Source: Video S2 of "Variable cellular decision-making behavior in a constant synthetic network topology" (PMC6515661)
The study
The authors built a circuit in budding yeast (Saccharomyces cerevisiae) in which two transcription factors each promote their own synthesis and repress the other's. All parts derive from the bacterial protein TetR. They vary repression strength, operator number and gene dosage and test how cells respond.

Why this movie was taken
It shows a clone with the weak-repression circuit (repressors are TetR alone, without the SSN6 repression domain; two tet operator repeats per promoter). A companion movie shows strong repression. One activator is fused to GFP (green), the other to mCherry (red); in the overlay, overlapping signals would appear yellow to orange. Cells were grown with doxycycline, which keeps the circuit off, then washed and placed on an agar pad without it. Single field, wide-field deconvolution microscope, images every 15 min; printed clock runs from 4.0 to 16.5 hrs (its zero is not stated, probably doxycycline removal). No scale given.

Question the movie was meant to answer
Once the circuit is allowed to run under weak mutual repression, which reporter or reporters do individual cells and their descendants express, and how does this change over time?

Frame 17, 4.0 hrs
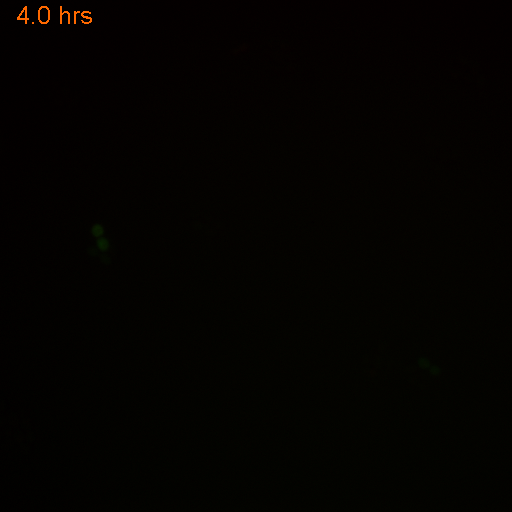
Each budding yeast cell here carries a two-sided switch, in which two TetR-derived activators, one fused to GFP and one to mCherry, each drive their own synthesis and repress the other's. Doxycycline pulls TetR proteins off their operators and so holds both loops off. Once it is washed out, traces of either activator can bind and amplify themselves. The repressors here are TetR alone, without SSN6, so they probably act mainly by occupying the two operators rather than by actively silencing the promoter. The test is whether such weak opposition makes a cell and its descendants commit to one activator or lets both accumulate.

At 4.0 hours the circuit is only starting. GFP-activator rose above background at about 3.5 hours in two touching cells, which now lead, with two weaker neighbours and a pair in a distant cluster; each pair is probably mother and daughter. Nearby cells remain almost dark, so onset differs between cells, as expected if self-activation starts by chance. The two leading cells already carry a trace of mCherry signal, several times that of dark cells but only about a fifth of their GFP. mCherry often matures more slowly than GFP, so early GFP does not yet establish commitment.

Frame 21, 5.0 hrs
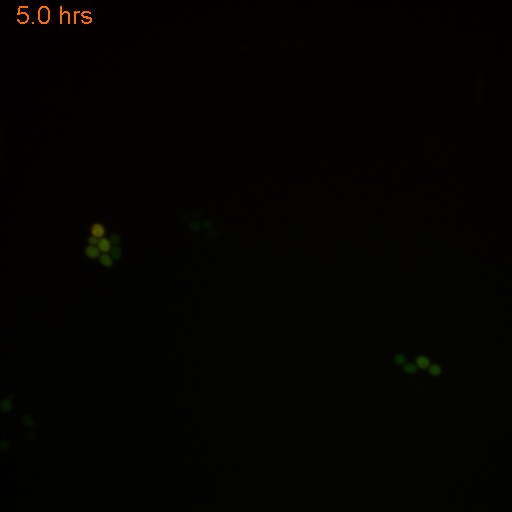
Weak repression is not keeping the second activator off. In the cluster that started first, the two leading cells keep gaining GFP-activator while mCherry-activator climbs faster. The foremost clearly shows both by 4.2 hours, its partner by about 4.5, and their two weaker neighbours by 5.0, when the leader's two signals are about equal. GFP bleed-through is unlikely, because cells of the strong-repression strain can be bright in GFP with no mCherry signal. TetR without SSN6, at only two operators, probably leaves enough leaky transcription for the second loop to ignite. The lag is about half an hour, so slow mCherry maturation could also explain it, with both proteins made together from the start; in other yeast fusions a maturing mCherry fraction was seen but none of GFP (PMC5802385).

Later-starting cells seem to repeat this order. Two once-dark cells in the same cluster, and cells in several other clusters, now show mainly GFP, while the early pair in the distant cluster is just gaining mCherry. A small bud-like cell between the leading pair already carries both, probably inherited through its mother's cytoplasm. Some cells remain dark, so onset is still staggered.

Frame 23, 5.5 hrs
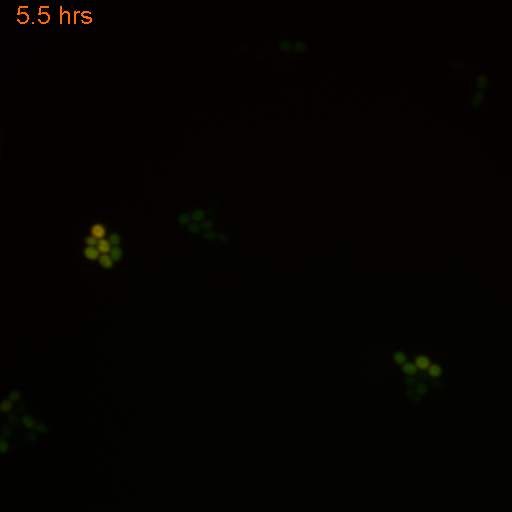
Both loops keep running together in the cells that started first, and GFP-first onset is spreading. In the leading cell mCherry-activator climbs faster than GFP-activator, so its balance tips further toward mCherry while GFP stays strong. Its partner, their small neighbour and the two other early cells follow. GFP has not been driven out, which argues against strong exclusion so far. Continued mCherry maturation or a strengthening second loop could each explain the shift. A mCherry-rich spot inside the leading cell may be activator in the nucleus, or mCherry persisting in the vacuole, where GFP is usually quenched.

The two late cells in this cluster gain GFP but still show little mCherry, although they touch mixed cells; each cell seems to run its own timetable. In the distant cluster, the early pair is becoming more mixed, and previously near-dark cells beside it now show GFP. Near the field's edge, a GFP-expressing cell's bud has enlarged and carries similar signal, consistent with inheritance through shared cytoplasm.

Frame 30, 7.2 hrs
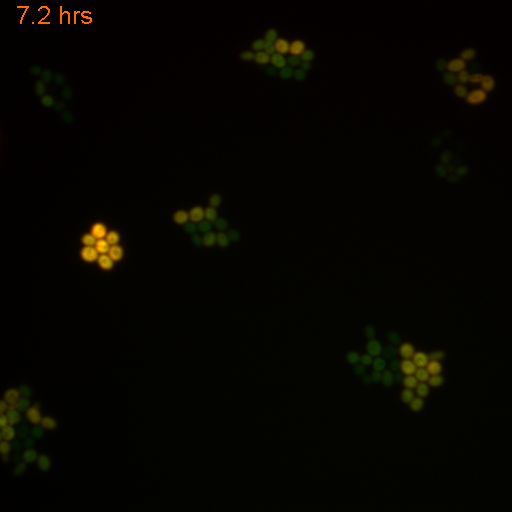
Most later-starting cells are converging on the same mixed state, so GFP-first looks mainly like a stage of onset rather than a commitment. In the first cluster, the two late GFP cells gradually gained mCherry-activator, and all seven cells now carry both. The distant cluster's bright lineage is also mixed, while a fainter group touching it remains mainly GFP, so contact does not seem to pass the state on. The central colony is split too: its edge cells turn mixed while those between them stay mainly GFP, and a few lower-left cells, lit since about 6.5 hours, have almost no mCherry.

The balance also varies. In the group near the far edge, the leading cells and a bud went from faint GFP to mCherry-leaning without first becoming bright, while later relatives are still GFP; the distant lineage stays more even. Random differences in loop activity could explain this, as could mCherry maturation. Newly visible groups again start with faint GFP.

The first cluster has brightened but shows no clear new cells in 1.75 hours, while other groups enlarge, partly because dark cells become visible. High activator load may slow its growth, or slow growth may reduce dilution and let both proteins accumulate.

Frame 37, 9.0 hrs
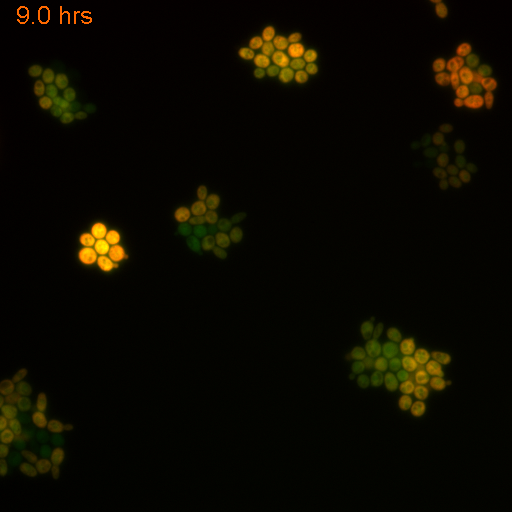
Most lineages now run both loops, so weak repression rarely preserves a GFP-first state: about 95% of the expressing area carries both activators at comparable signal, against about 6% at the same clock time in the strong-repression strain. In the cluster near the top, mCherry-activator spreads from two leading cells to nearly all, while GFP stays strong. Even the faint group below the mCherry-rich one gains mCherry without first becoming bright, so a second loop does not seem to need a high GFP-activator level.

Two patches lag. In the central cluster, about three touching cells, probably relatives, stay mainly GFP for the whole 1.75 hours as neighbours turn mixed, and four or five touching cells in the lower-left cluster show almost no mCherry. The first cells added mCherry within about half an hour, and fainter cells elsewhere already show it, so neither slow maturation nor low brightness easily explains this. The second loop has probably not taken hold there, by chance or through partial repression; whether that lasts is open.

The first cluster still has seven main cells, but two now carry tiny buds. High activator load, if it is the cause, slows division rather than abolishing it.

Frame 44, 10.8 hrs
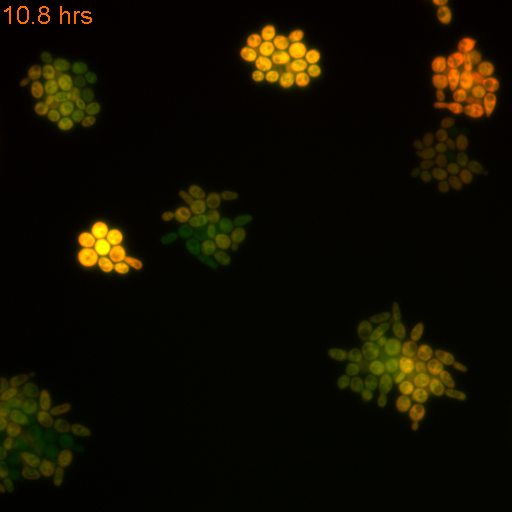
Mixed expression remains the rule. The GFP-leaning cells in the top cluster and in the mCherry-rich one have gained mCherry-activator, as have most of the faint group below, still without becoming bright. Neither loop visibly shuts the other off, although in the central and lower-left colonies mCherry has begun to slip while GFP holds.

The lagging central lineage still holds out. Its cells stay mainly GFP after another 1.75 hours, and elongated buds beside them, probably their daughters, are mainly GFP too. GFP-dominance can thus persist through budding, probably because daughters inherit GFP-activator while the second loop stays weak. The lower-left GFP patch persists in the same way.

Growth tracks expression only loosely. The first cluster's two tiny buds have grown into large mixed daughters, making nine cells, and the top cluster adds few cells, while dim groups add many buds; yet the mCherry-rich cluster, bright in mCherry but not in GFP, buds as actively as they do. Activator load may slow growth, or slow growth may limit dilution. Elongated buds at several colony edges suggest stress or nutrient limitation; cells of the strong-repression strain stay round in crowded colonies, so crowding alone is unlikely.

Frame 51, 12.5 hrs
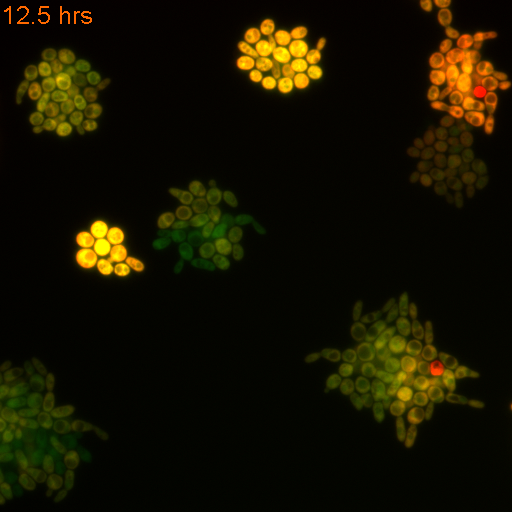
Mixed lineages still run both loops, but their balance drifts back toward GFP because mCherry falls while GFP holds. Since 10.8 hours the central and lower-left colonies have lost about a fifth of their mean mCherry signal with GFP slightly up, and the mCherry-leaning half of the lower-right colony becomes more even. Dilution by growth would lower both stable proteins, so the shift needs slower mCherry synthesis, faster turnover or mCherry bleaching. Repression by GFP-activator is not required, because mCherry-only lineages of the strong-repression strain also start fading in this interval. Many cells look ring-like, probably because enlarged vacuoles exclude the activators.

Two cells, one in the mCherry-rich cluster by 11.5 hours and one in the lower-right cluster by 11.8, lose most of their GFP between consecutive images, 15 minutes apart, while keeping mCherry, and stay so. That is too fast for repression plus dilution to clear a stable GFP fusion, and leakage from a burst cell should lose both. They are probably dying: acidification would quench GFP (EGFP pKa about 6.0) but spare mCherry (below 4.5; PMC6508812). They are not convincing switches.

The central GFP-dominant lineage persists, still producing elongated, GFP-dominant buds. The bright first cluster remains at nine main cells.

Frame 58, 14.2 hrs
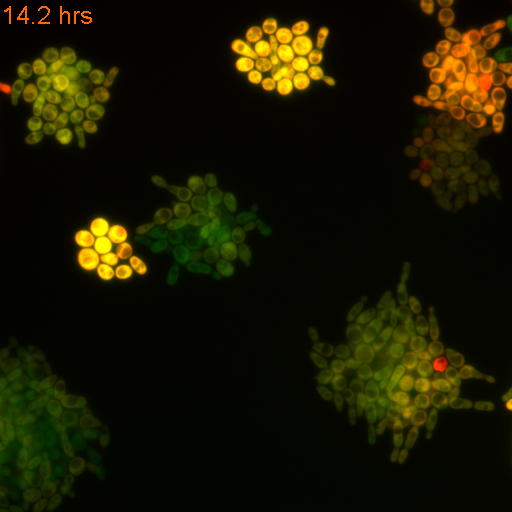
Weak repression still lets both loops coexist, and the bias toward GFP grows as mCherry keeps falling. Since 12.5 hours mean mCherry signal has dropped by about a quarter in the central and lower-left colonies and an eighth in the lower-right one, while GFP has barely moved. Growth dilution alone would lower both, so mCherry synthesis, turnover or bleaching must differ from GFP's. The first and top clusters stay bright in both, but many of their cells are at the display ceiling in mCherry, so small ratio changes there cannot be read.

The GFP-dominant central lineage persists and extends more elongated buds, so this state has outlasted several rounds of budding without becoming general. Other GFP-dominant cells come into view from the field's edge beside the mCherry-rich cluster.

A cell in the faint group loses over half its GFP between 13.5 and 13.8 hours but keeps its mCherry, again suggesting dying with GFP quenched, though viability is untested. A red-fluorescent, GFP-poor cell also enters from the left edge at about 13.5 hours, its history unseen.

In the first cluster, a small bud enlarges into a tenth mixed cell, confirming slow division. Its neighbour fades in both signals around a dark vacuole-like space, perhaps reflecting stress, and is not a clear switch.

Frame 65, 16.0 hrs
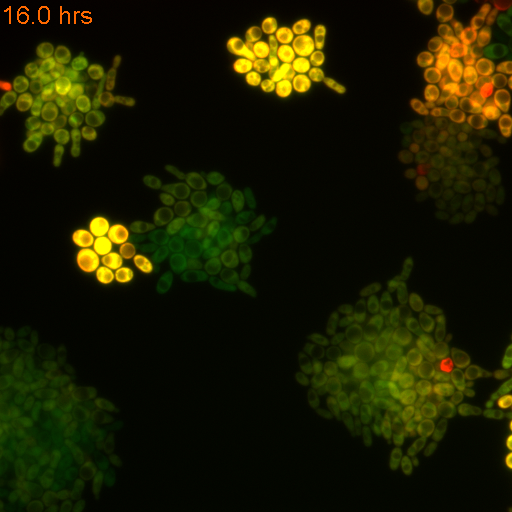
Both loops remain on together, but proliferating lineages keep losing mCherry-activator signal while GFP-activator stays nearly level. Since 14.2 hours the lower-right colony has gained many cells and lost about a fifth of its mean mCherry, the central and lower-left ones a quarter to a third, with GFP changing by less than a tenth. GFP synthesis must therefore roughly keep pace with growth, whereas mCherry is made more slowly, lost faster or bleached. The mCherry-rich cluster also drifts toward GFP. In the strong-repression strain, mCherry-only lineages fade over the same hours while GFP-only ones hold, so this loss does not need GFP-activator and is not good evidence of switching.

The GFP-dominant central lineage persists, but stands out less as its neighbours lose mCherry, so similar balance need not mean shared commitment.

The first cluster stays at ten mixed cells. Its newest daughter enlarges, while the previously fading cell dims further and may be failing or losing expression.

The intensely red-fluorescent cell in the lower-right colony stays without GFP, has shrunk by about a fifth, looks crumpled and shows no bud, strengthening the case for death over switching.

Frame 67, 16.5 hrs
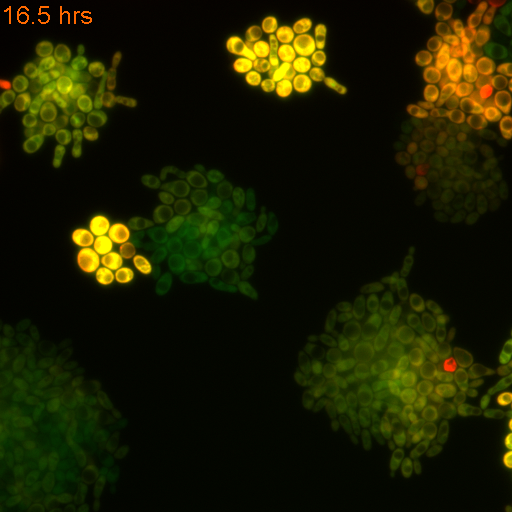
Weak mutual repression ends the movie with both activators coexisting in most lineages, and no cell clearly switches over this last half hour. The dim colonies keep budding: the chain at the top edge of the lower-right colony grows a new tip bud, the central colony adds buds at its edges, and the lower-left one spreads outward. These buds share their neighbours' weak, GFP-leaning signal, as expected from inherited cytoplasm, though new synthesis may contribute.

The bright first cluster stays at ten mixed cells, with its fading member still dim, and the bright top cluster adds no obvious cells. These two clusters have grown least, but the mCherry-rich one has expanded much more, so the link between high expression and slow growth is partial and its direction unresolved. The GFP-dominant central lineage and the lower-left GFP patch also persist.

Overall, cells usually started GFP-first and then became mixed, with ratios varying between lineages. This suggests repression too weak to enforce exclusive commitment in most cells. The persistent GFP-dominant lineages show that coexistence is not uniform, and the late fall of mCherry shows that the balance is not fixed, though that fall also occurs without GFP-activator in the strong-repression strain.

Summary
Each yeast cell carries two TetR-derived activators, one fused to GFP and one to mCherry, that drive themselves and repress each other. Doxycycline keeps both off the DNA; without it, trace activator can ignite either loop. GFP-activator appeared at about 3.5 hours in the first cells, and mCherry-activator was clear in the leader by 4.2. All seven cells of that cluster were mixed by 7.2. Other cells started at different times, usually GFP-first, and by 9.0 hours about 95% of the expressing area was mixed. TetR alone at two operators probably leaks enough for both loops to run. A central lineage and a lower-left patch stayed GFP-dominant from about 7 hours to the end, through budding. mCherry signal peaked at about 9 hours in the central and lower-left colonies and later elsewhere, then fell while GFP held nearly level. Growth dilution alone would lower both, so the shift needs unequal synthesis, turnover or bleaching.

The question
Under weak mutual repression, most cells and their descendants express both reporters, usually GFP first and mCherry soon after, with ratios that differ between lineages and later shift toward GFP. A minority remain GFP-dominant through budding. No lineage was seen to become mCherry-only, although a red-fluorescent cell of unknown history entered from the edge. The movie answers clearly that coexistence is the common outcome: the frames at 5.5, 7.2 and 9.0 hours show mixing spread, and 14.2 and 16.5 show it persist. The strong-repression companion supports weak repression as the cause: there only about 6–7% of the expressing area was mixed from 9 hours on, and most cells were mCherry-only or GFP-only. That compares one clone of each. Stability is answered only partly, since the ratio was still changing at 16.5 hours, crowding hides some cells, the brightest cells saturate the display, and mCherry maturation and bleaching affect the balance.

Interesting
1. The brightest clusters divide slowly. The first went only from seven main cells to ten between 5.5 and 16.5 hours, and the top cluster added few, while dim colonies expanded nearly four-fold after 9 hours. The mCherry-rich cluster grew well, so the link is partial. Strong activators may burden cells by tying up transcription machinery, or slow growth may let protein accumulate. Test: titrate doxycycline and measure single-cell growth; separately, slow growth by other means.

2. GFP-dominance is inherited in at least two colonies, without a clear mCherry-only counterpart. Daughters may inherit GFP-activator while the second loop stays weak, or a lineage may have a mutated or lost mCherry cassette. The persistence is clear, the cause a guess. Late mCherry loss is a separate matter, because mCherry-only lineages in the companion fade too. Test: recover GFP-dominant cells, reset them with doxycycline, sequence them and swap the fluorophores; halve the mCherry exposure to test bleaching.

3. Three cells lost most of their GFP within 15 minutes while keeping mCherry. Acidification during death probably quenches GFP but spares mCherry (PMC6508812); I am moderately sure, and one later shrank and looked crumpled. Test: a viability dye that avoids both channels, plus a pH sensor.

